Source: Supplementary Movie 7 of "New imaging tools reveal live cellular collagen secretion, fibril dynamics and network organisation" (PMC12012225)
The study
The authors tag the type I collagen α2 chain with the bright green fluorescent protein mNeonGreen (mNG-Col1α2), express it in cultured human cells, and use several kinds of light microscopy to follow collagen inside and outside living cells.

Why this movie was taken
It follows labelled intracellular collagen in Saos-2 human osteosarcoma cells, which make their own type I collagen, for comparison with HT1080 cells, which do not. Cells are transfected with mNG-Col1α2; no drug treatment is mentioned. Green is mNG-Col1α2; the multicoloured lines are TrackMate software tracks of detected particles, not a second stain. What each line colour means is not stated. Single panel, live Airyscan confocal, one frame every 206 ms, 160 frames (about 33 s). The scale bar is unlabelled, probably 10 µm as in the matching figure.

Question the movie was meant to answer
Do the mNG-Col1α2-labelled particles move in these cells and, if so, along what paths and how fast?

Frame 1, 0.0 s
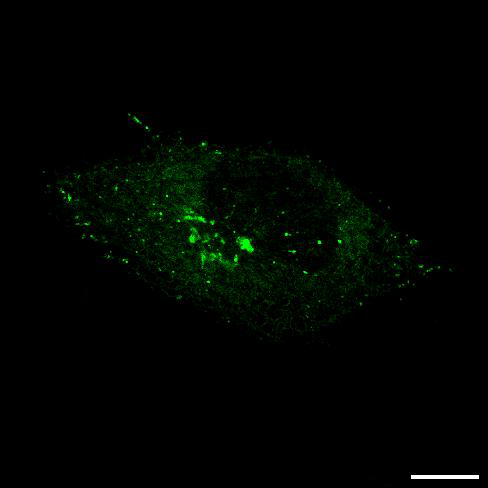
This Saos-2 osteosarcoma cell is caught partway through making and exporting type I collagen. Osteoblast-like cells of this kind synthesise α1 and α2 chains into the endoplasmic reticulum (ER), where two α1 chains and one α2 fold into a stiff procollagen triple helix about 300 nm long. Procollagen then passes through the Golgi and leaves in carriers that motors usually haul along microtubules to the surface; misfolded chains can be diverted to lysosomes. Because Saos-2 cells supply their own α1 partner, tagged α2 can probably join normal trimers, though mNeonGreen alone cannot distinguish trimers from free chains.

At this moment mNG-Col1α2 occupies several pools. A faint, finely meshed signal fills the cytoplasm and thins over the oval nucleus, as expected for ER. Bright ribbons and clumps gather beside the nucleus, probably Golgi, although the largest clump could be an aggregate or lysosomes. Small puncta scatter through the cytoplasm and concentrate near both tapered ends and along a thin process, where they could be secretory carriers, endosomes or collagen already outside the cell. A few lie over the nucleus, presumably in cytoplasm above or below it. One frame cannot show movement and no tracks are drawn yet; the following seconds will test which puncta are transported, how fast and along what paths.

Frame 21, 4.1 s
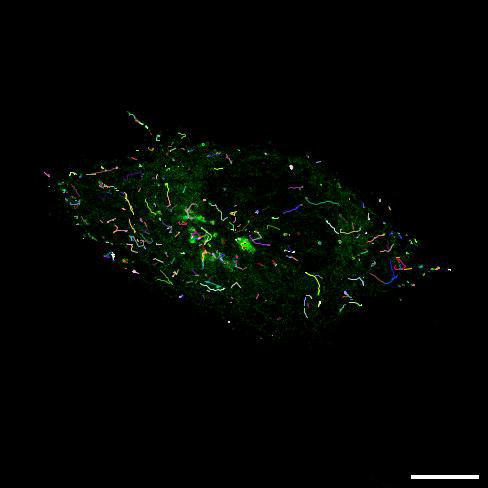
The cell is actively hauling some of its mNG-Col1α2 cargo, outward and inward, while holding the rest nearly still. One punctum beside the lower edge of the nucleus heads toward the cell margin on a smoothly curved path, covering roughly 4 µm in 4 s. Another starts on the far side of the nucleus and runs about 5 µm across it toward the presumed Golgi by 3.3 s, or 1.6 µm/s if the bar is 10 µm. Such long, directed runs exceed what diffusion would usually give a vesicle and match kinesin or dynein pulling along microtubules, though neither is labelled.

Many other puncta make only short, kinked or looping excursions, especially at the tapered ends, and two over the nucleus barely move. These may be tethered, paused between motor runs, or already outside the cell. The presumed Golgi ribbons and the large clump stay put. Tracks begin beside both, but crowded signal there makes linking unreliable, so budding is unproven. The lines accumulate over time, so their growing density does not mean more carriers.

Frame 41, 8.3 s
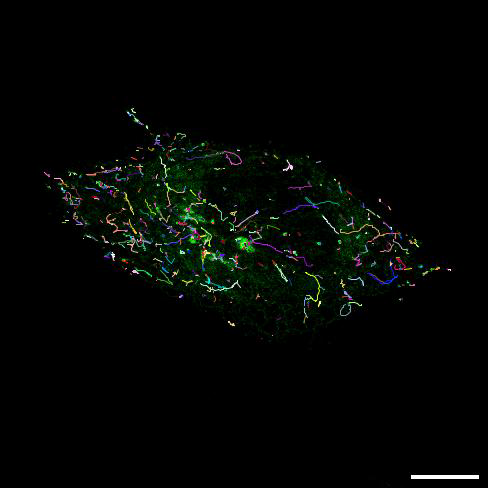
The cell is moving mNG-Col1α2 cargo in both directions, not simply exporting it. One carrier leaves the side of the large clump and runs about 4 µm across the nuclear region at roughly 1.4 µm/s, stopping by 5.8 s next to a pair of still puncta. Just ahead of it a second carrier sets off at about 5.1 s, before the first arrives, and adds roughly 3 µm in the same direction by 8.3 s; the two lie almost end to end, so they suggest one route used twice rather than a single long run. Meanwhile a punctum over the nucleus makes a straight run of about 4 µm back toward the presumed Golgi within about 1.5 s, or nearly 3 µm/s if the bar is 10 µm. Inward runs like this probably reflect dynein, so some labelled particles may be recycling or lysosome-bound rather than secretory.

On the far side of the presumed Golgi from the nucleus, a new path lines up with an older one and reaches nearer the margin, hinting at a shared microtubule. Long runs are intermittent: the curved run below the nucleus has largely ended, with only a short hook added. Two other paths now curl into loops, from track-switching or linking errors. The clump, the ribbons and the two puncta over the nucleus hold their positions.

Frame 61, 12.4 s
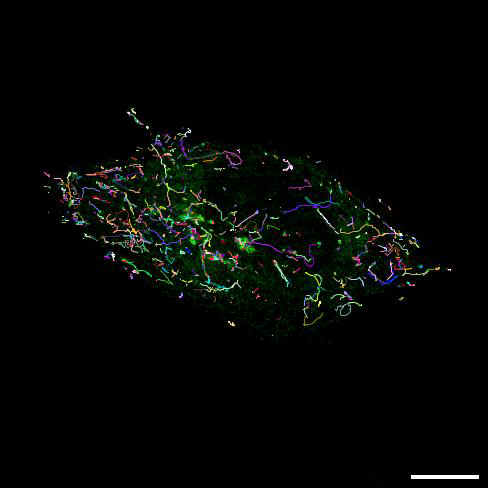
MNG-Col1α2 carriers keep switching between runs, turns and pauses, as expected when cargo changes microtubules or opposing motors compete. The leading of the two carriers crossing the nuclear region stops heading outward and makes a sharp U-turn, adding roughly 4 µm, much of it by about 10.3 s. Its track ends beside one of the near-stationary puncta over the nucleus, so this could be a microtubule switch, a meeting of two compartments or a linking error; fusion is not shown.

Some routes seem to be reused. Near the tapered end that lies beyond the nucleus from the Golgi, two new tracks follow an existing curved path, entering it from opposite ends by about 11.8 s, which strengthens the earlier hint of shared microtubules. A path from the Golgi side lengthens toward the base of the thin process. At the far tip another carrier travels the other way, running about 4 µm inward from the puncta there toward the cell body by 11.3 s, so cargo near the surface can be retrieved as well as delivered. No release is visible. The presumed Golgi and clump stay put, so traffic continues around stable stores.

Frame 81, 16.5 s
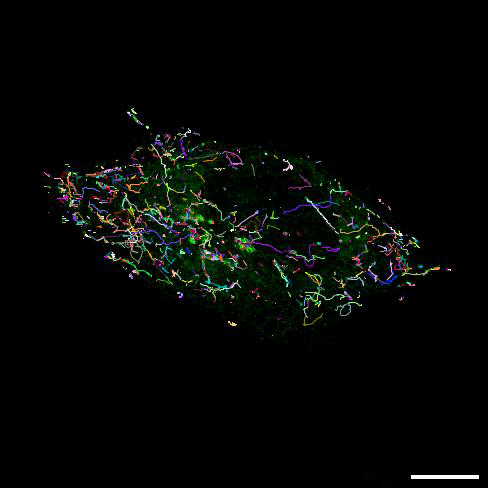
The cell keeps short motor-like runs going between stable compartments. From beside the near-stationary punctum over the nucleus where the earlier mNG-Col1α2 track ended, a carrier now runs nearly 3 µm toward the second punctum between 13.4 and 14.2 s, about 3 µm/s. It waits there for roughly a second, then turns back and retraces about 1.5 µm by 16.3 s. Both puncta persist throughout, so a separate carrier passing between them fits better than fusion, and the reversal on nearly the same line fits opposing motors on one microtubule. Whether it is the carrier that made the earlier turn is uncertain, because the punctum hides the join.

Elsewhere, a path of about 3-4 µm grows on the presumed Golgi's outer side and leads toward the ribbons, so cargo reaches the Golgi region from this side too, and another joins previously separate tracks below the nucleus. Most additions at the tapered ends are still short and kinked, consistent with tethering or frequent pausing. The Golgi ribbons and clump hold position, and no release is visible.

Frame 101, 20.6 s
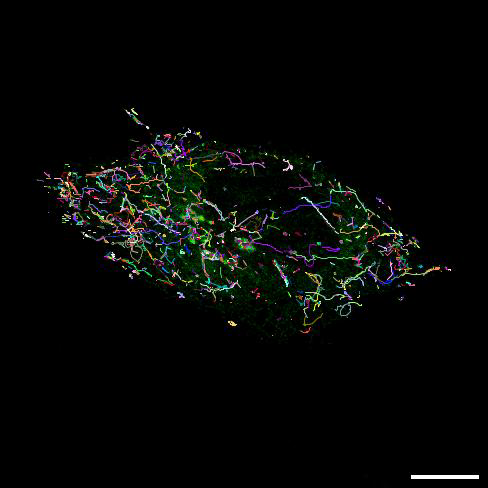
The cell keeps sending mNG-Col1α2 cargo on long runs, several of them on the far side of the nucleus from the presumed Golgi. A track lying alongside the earlier nuclear-region route lengthens by about 4 µm, nearly straight, toward the far tapered end by 19.6 s, at 1.3-1.5 µm/s. It passes below the two near-stationary puncta, which stay put. Nearer the upper edge, another path grows 4-5 µm along the cell margin toward the same end by 20.6 s. It follows the edge rather than meeting it, so peripheral microtubules probably carry this cargo beneath the surface before any release.

At the upper edge of the nucleus, a track that had curled into a loop straightens out and adds 3-4 µm at just under 1 µm/s, as if a confined carrier engaged a motor, though mislinking could produce the same shape. A second track retraces a curved path between Golgi and nucleus after 18.7 s, again favouring shared routes. The Golgi ribbons and clump hold position.

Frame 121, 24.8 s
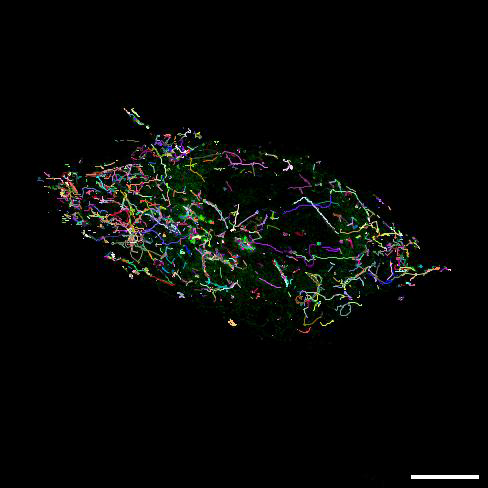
The cell keeps traffic moving both toward and along its edge, with long mNG-Col1α2 runs mixed among short moves. Below the nucleus, a carrier runs about 3.4 µm inward, nearly straight, between 21.2 and 23.5 s, or 1.5 µm/s if the bar is 10 µm. At almost the same time another runs about 3 µm along the lower margin on the Golgi side, heading for that tapered end at roughly 2 µm/s and lining up with an older track there. As before, margin-following cargo probably rides peripheral microtubules. By contrast, the track that ran back across the nuclear region bends and adds only about 1 µm on the Golgi-facing side by 22.9 s, suggesting that inward transport can slow and resume.

Close to the inner side of the presumed Golgi, a curved track lengthens by about 1 µm toward a spot where two other paths already meet. Routes converging there could mean that a microtubule-organising centre lies nearby, though crowding could also draw tracks together and no microtubule marker confirms it. The clump, the ribbons and the two near-stationary puncta hold position, and no release is visible.

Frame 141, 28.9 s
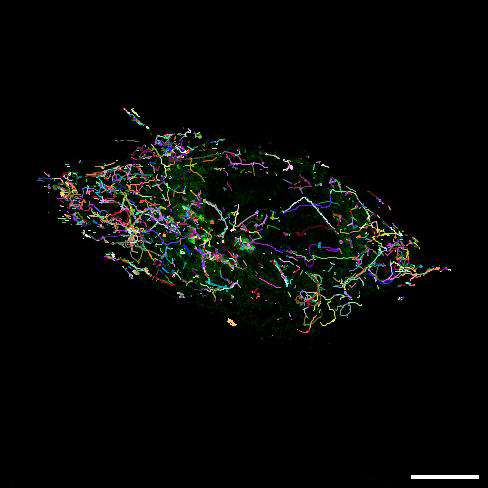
The cell shows that cargo which looks parked can start moving again. One mNG-Col1α2 particle over the nucleus, until now confined to about 1 µm, sets off toward the far tapered end at about 24.9 s. It covers roughly 4 µm by 28.8 s in short bursts of up to about 2 µm/s, with pauses near 25.6 and 27 s. A tethered or idle carrier engaging kinesin or dynein would behave this way, so some "stationary" puncta are probably paused rather than permanently stuck.

Other cargo heads inward: near the lower margin, a short path lengthens by about 3 µm away from the edge, mostly between 26.6 and 28.4 s, and the inward nuclear-region run adds about 2 µm toward the presumed Golgi. A curved route near the far end fills in by about 5 µm almost entirely after 28.3 s, too fast for one motor-driven carrier, so track-linking is likelier there. The clump, the presumed Golgi and the other two near-stationary puncta hold position.

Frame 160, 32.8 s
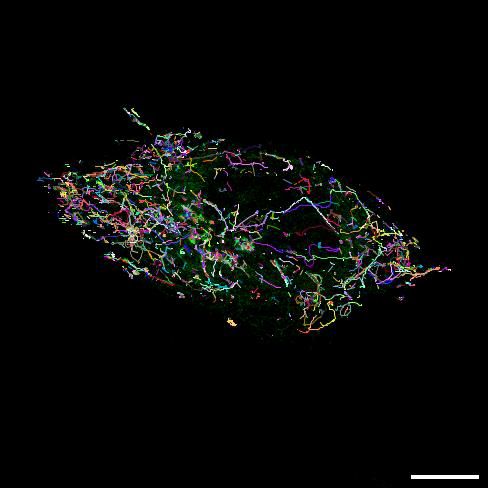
The cell ends the recording with mNG-Col1α2 traffic still passing between the nuclear region and the presumed Golgi. The inward nuclear-region track continues past its last pause, adding about 2 µm by about 30.3 s and linking to an older path by about 31.7 s. On that older path another carrier has meanwhile advanced about 2.5 µm, at roughly 1 µm/s, and reached the spot beside the presumed Golgi where several routes meet by about 31 s. Two carriers following one another inward strengthen the idea of a convergent microtubule array, though the final join could be a linking error. Near the upper edge of the nucleus, another carrier runs nearly 2 µm and then turns about a right angle for another 2 µm, as if switching tracks. Short paths also appear between the lower side of the presumed Golgi and an older curved route.

Over about 33 s, then, the particles do move, combining bidirectional runs of roughly 1-3 µm/s, if the bar is 10 µm, with long pauses. The clump and presumed Golgi remain fixed. No release is visible, so how much of this traffic is secretion stays open.

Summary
This Saos-2 osteosarcoma cell probably makes procollagen in the ER, passes it through the Golgi and moves some in small carriers. At 0 s, mNG-Col1α2 fills an ER-like mesh, bright Golgi-like ribbons, a large clump beside the nucleus and scattered puncta. By 8.3 s, puncta had made directed runs of several micrometres, some outward and others inward across the nuclear region toward the presumed Golgi. Between 8.3 and 16.5 s, carriers turned, paused, reversed and sometimes retraced earlier routes, and one ran inward from the far tip, which suggests motors working on shared microtubules. From about 16 to 24 s, long paths formed across the nuclear region and along both margins, with no clear lull in traffic. A nearly stationary particle set off at about 24.9 s, and inward tracks reached the presumed Golgi's neighbourhood by about 31 s. The ribbons and clump stayed in place while the labelled signal faded, by about a third in the ER-like mesh, probably from bleaching. No release was visible, and puncta could be secretory, recycling or lysosome-bound.

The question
The movie answers the question partly: clearly yes for movement, approximately for paths and speed. Particles follow straight, curved, kinked and looping paths, moving outward, inward and along the margin, while others stay within about 1 µm. The 8.3 s frame shows early runs; 16.5 and 24.8 s show turns and margin-following routes, and 32.8 s shows the long route ending near the presumed Golgi, a line shared by at least two carriers. Clear runs reach roughly 1-3 µm/s, if the bar is 10 µm. These are selected examples, not a population average. Accumulated tracks hide direction and timing in still frames, and crowding causes linking errors. Microtubules are not labelled here, but companion Saos-2 recordings support their role: track lines longer than 2 µm numbered 20 of 216 in an untreated film and 2 of 300 after colchicine, which removes microtubules. Which motors act, what the carriers are and whether they secrete remain untested in this movie.

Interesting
First, several tracks converge beside the presumed Golgi by 32.8 s, including the long nuclear-region route. A microtubule-organising centre may lie there; I am moderately unsure, because crowding could join tracks. Imaging pericentrin, microtubules and a Golgi marker in the same tracked cell would test this.

Second, tracks crowd the cytoplasm on the Golgi's outer side, while the lower margin below the nucleus stays sparse despite ER-like signal there. The cell may bias traffic toward one end. The difference is clear, but its cause is not: cell thickness, focal plane and detection could contribute. Volumetric imaging of several cells with microtubules labelled would help.

Third, one isolated spot near the lower margin stays within about 1 µm from 8.3 to 32.8 s. It could be collagen outside the cell or a tethered carrier; confinement is fairly sure, location is a guess. Surface antibody staining without permeabilisation, or an extracellular quencher, would distinguish them.

